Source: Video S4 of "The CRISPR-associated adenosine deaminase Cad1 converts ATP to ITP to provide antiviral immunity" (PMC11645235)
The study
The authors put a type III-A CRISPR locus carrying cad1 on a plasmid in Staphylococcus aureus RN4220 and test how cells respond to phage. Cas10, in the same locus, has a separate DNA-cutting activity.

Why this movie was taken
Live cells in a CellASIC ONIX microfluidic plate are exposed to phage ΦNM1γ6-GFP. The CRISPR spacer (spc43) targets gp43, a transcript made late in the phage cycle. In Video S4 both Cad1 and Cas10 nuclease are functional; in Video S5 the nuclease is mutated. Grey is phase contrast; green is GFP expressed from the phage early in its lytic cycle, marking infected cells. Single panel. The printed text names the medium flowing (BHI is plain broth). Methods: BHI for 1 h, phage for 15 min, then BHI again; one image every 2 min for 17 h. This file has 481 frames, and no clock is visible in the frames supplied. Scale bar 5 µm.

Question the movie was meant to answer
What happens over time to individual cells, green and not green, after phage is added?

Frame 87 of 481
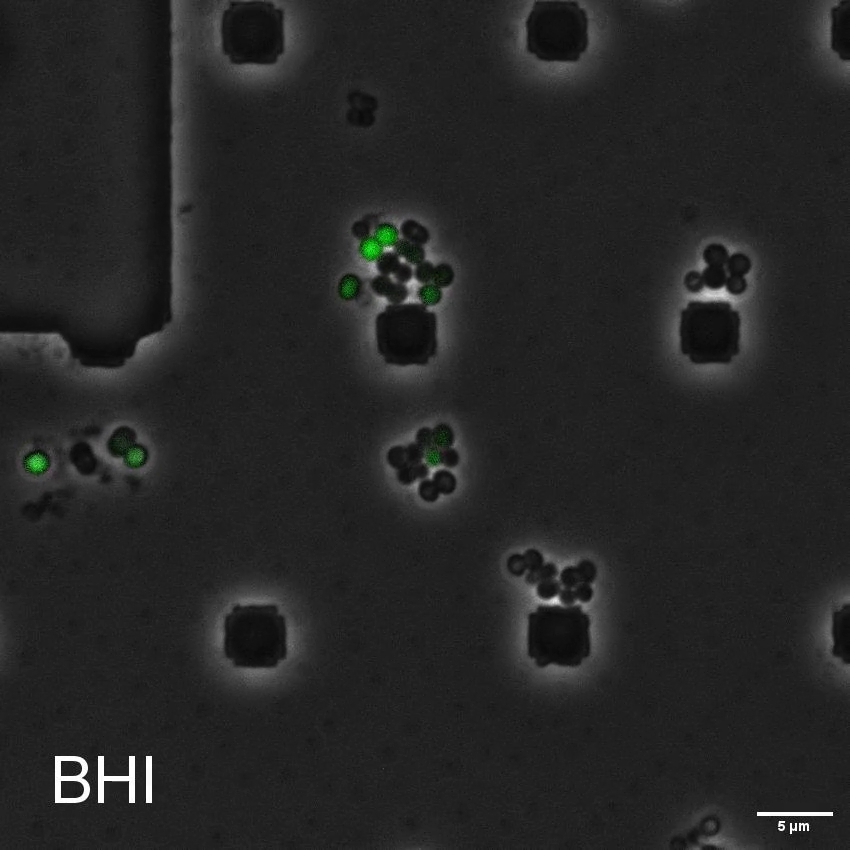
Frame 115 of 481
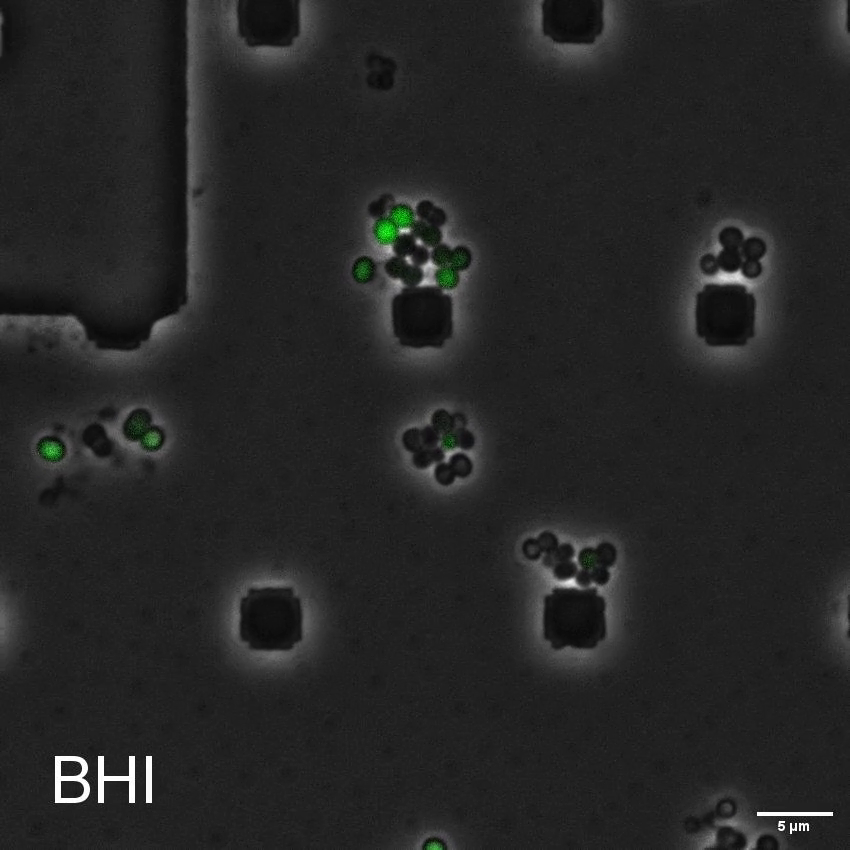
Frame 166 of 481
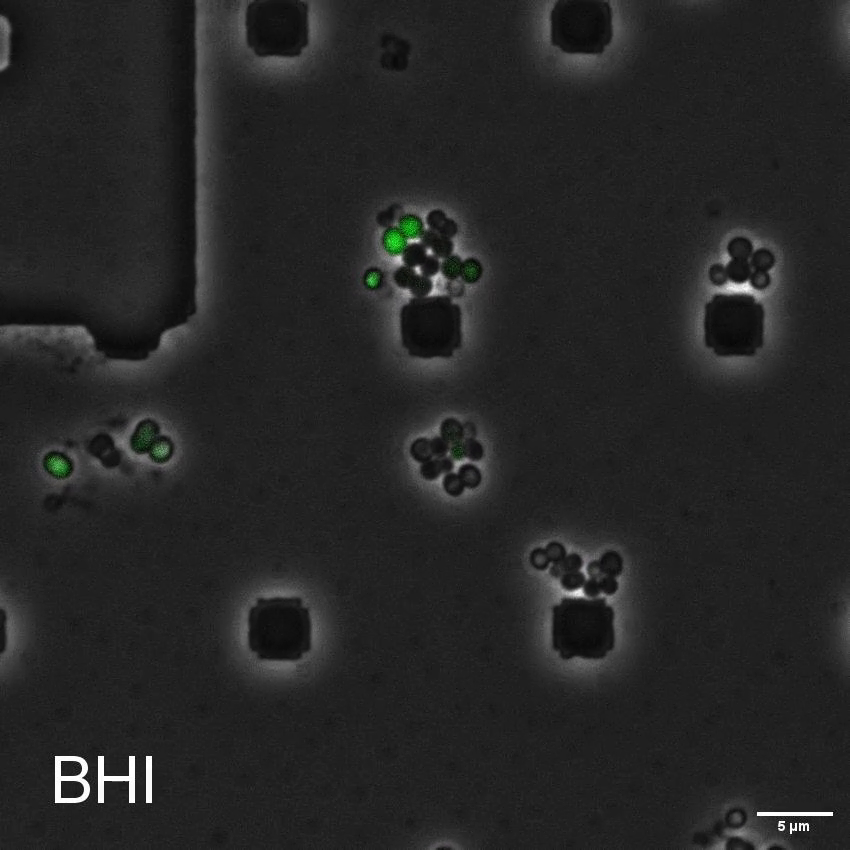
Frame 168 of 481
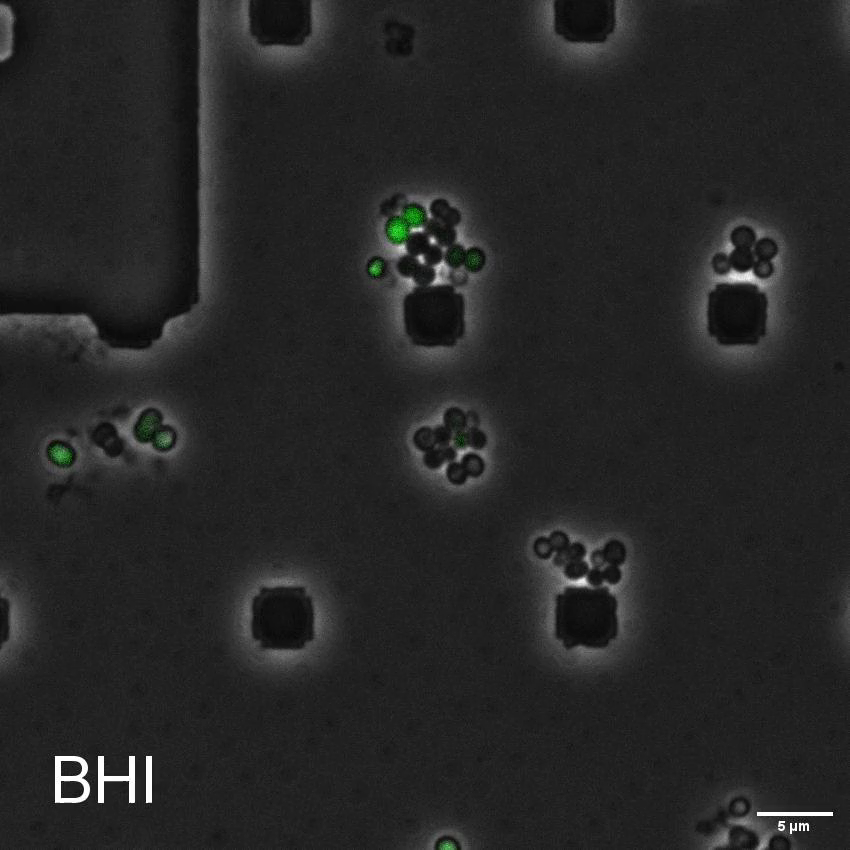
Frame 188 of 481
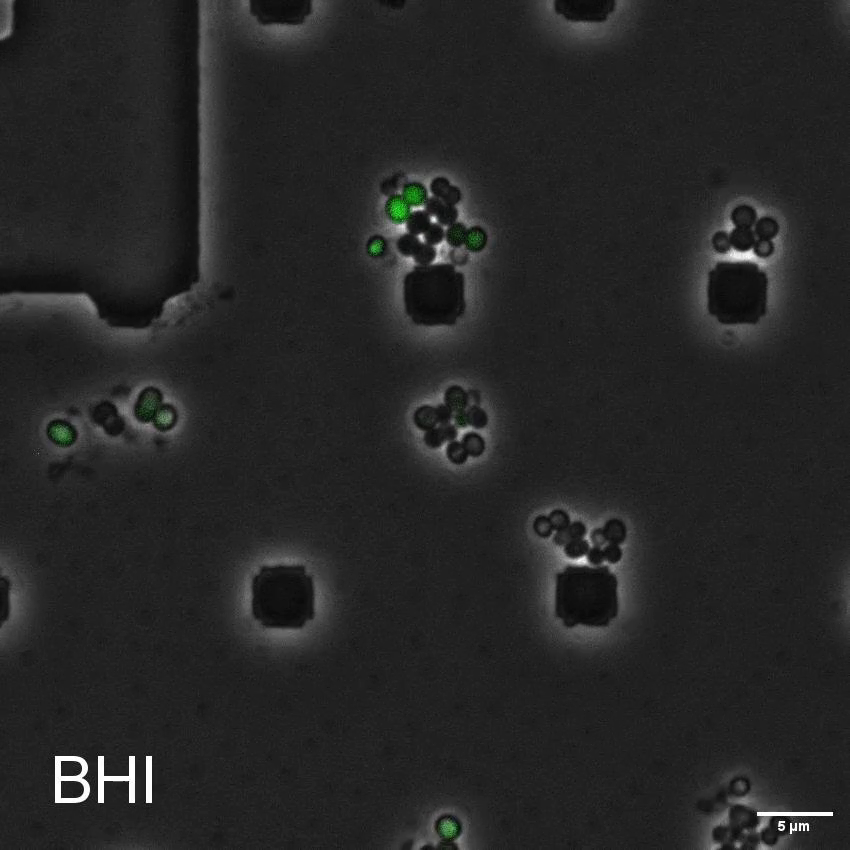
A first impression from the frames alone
Cells with no visible infection stop dividing with the first infection wave and stay stopped for hours. Seen: these groups grow before phage, then add essentially no cells from about the time GFP peaks elsewhere. The right-hand group stays at five for many baseline doublings (about 48 min each). Established: in the published model, arrest follows sensing of a late phage transcript inside the infected cell, so uninfected neighbours should keep growing. Inference: some residents may carry infections that trigger CRISPR before GFP is detectable. Others may be stopped from outside, by lysate products, by abortive phage adsorption, or by a medium or chamber change. Arrest without the infection reporter would matter because counts of GFP-positive cells would then underestimate the response.

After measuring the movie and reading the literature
Phage-exposed cells stop dividing without turning green
In one movie, three small groups of virus-exposed bacteria stopped dividing for hours with no green reporter signal at first, and the likely but untested reason is that their CRISPR alarm fired on an early viral message before the reporter could build up.

What is not tested comes first. No file here shows that the dark cells carry phage, or that Cad1 stops them: there is no phage-DNA label, no mock switch and no dead-Cad1 movie.

What is seen: all three groups that were dark at frame 55, about 25 cells in one field, grow through the phage pulse and then stop. The right group reaches five and is five at frame 392; the mid and low groups reach about ten and stay there. Nine of these cells were measured and never turn green. By eye, about six of the 25 turn green hours later, so 'GFP-negative' describes the first wave only. The core of the large cluster was not counted and contains cells that turn green, so that part of the finding is not confirmed. Display clipping could hide faint GFP.

The setting must be corrected. The field is the Fig. 7E row Cad1, Cas10HD, spc14, called Video S3. The guide reads early gp14, with gfp a little downstream, and Cas10 cannot cut phage DNA. Arrest before visible green is then plausible.

The best reading, at about 60%, is silent infection. For it: about 0.9 of cell area is green in MMC3 and MMC7 at this stage, so phage reaches most cells there; some arrested dark cells turn green late; and in MMC4, with active Cas10, one measured dark cluster slows and then grows quickly. It slows and does not fully stop, and the automatic counts there are imperfect. Against it: none of the five right cells ever turns green; dark and green go by cluster (0.00 against 0.86), as uneven phage dose or bystander effects would give; late green may be new infection; and hours-long dark arrest was seen in none of the four other movies, where it was scorable in few cells.

The paper says the majority turned green and stopped. My area share of 0.65 for the scored cells agrees. Its figure shows the dark minority without comment, and the text says Cad1 does not affect gfp expression, which may not hold for that minority.

The kind of result is already published. In PMC11708336, early-targeting cas10HD cells did not express GFP yet stalled, and the authors suggested that Csm6 destroyed gfp RNA. For Cat1, non-fluorescent cells were reported to divide, which goes the other way. What is left as new is small: the same look with Cad1, reported not to act on RNA. The practical caution is that green counts may miss some arrested cells.

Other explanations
1. Uninfected bystanders stopped from outside (lysate, adsorption without infection). For: nearby left cells lyse at frames 62-70; right group 0 of 5 green; dark by cluster. Against: high green share in MMC3 and MMC7; some late green. About 18%. 2. Medium switch, temperature, light or chamber change. For: no mock switch. Against: growth continued through the pulse; MMC4 and MMC5 later fill the field. About 10%. 3. Other non-specific slowdown or death: cells pale but stay whole. About 10%. 4. Daughters washed away: contradicted by identifiable cells in the right group. About 2%. Compatible with the best explanation and not separated from it: GFP below the clipped display floor; uneven dose; bright lysing left cells being a lineage with weak CRISPR.

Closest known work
Nearest, passages read: PMC11708336. Same host and type III-A system; cas10HD cells with early spacer spc15 'did not express GFP, yet stalled their proliferation', spc36 gave dim uneven GFP, and Cas10 nuclease prevents prolonged arrest. Differs: Csm6 (an RNase), phage ΦNM4γ4-gfp, darkness attributed by hypothesis to Csm6 destroying gfp RNA. Left as new: the same look in about 25 cells of one field with Cad1, which the source found not to act on RNA. PMC10808066, passages read: Cam1, same phage and spacers; majority with spc14 and dCas10 green and stopped. PMC12162218, passages read: Cat1, spc14, cas10HD; green cells arrest and non-fluorescent ones divide, which goes against my reading. PMC12715507, passages read: Chp, spc43, green cells arrest. PMC10888962: abstract only.

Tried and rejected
Threshold area in the main movie: boxes caught pillars and cells turn pale; dropped. Watershed counting: split walls and merged clusters; dropped. A check 'right' box lay on the pillar and 'bigcore' box included green neighbours; right redone in a check, big core not redone. A check MMC4 boxes gave 0.00 green but missed the one green cell seen in another cluster. My first version said the MMC4 counts agreed with eye and that cells paused; both were too strong. GFP brightness was not compared between movies because display scaling may differ.

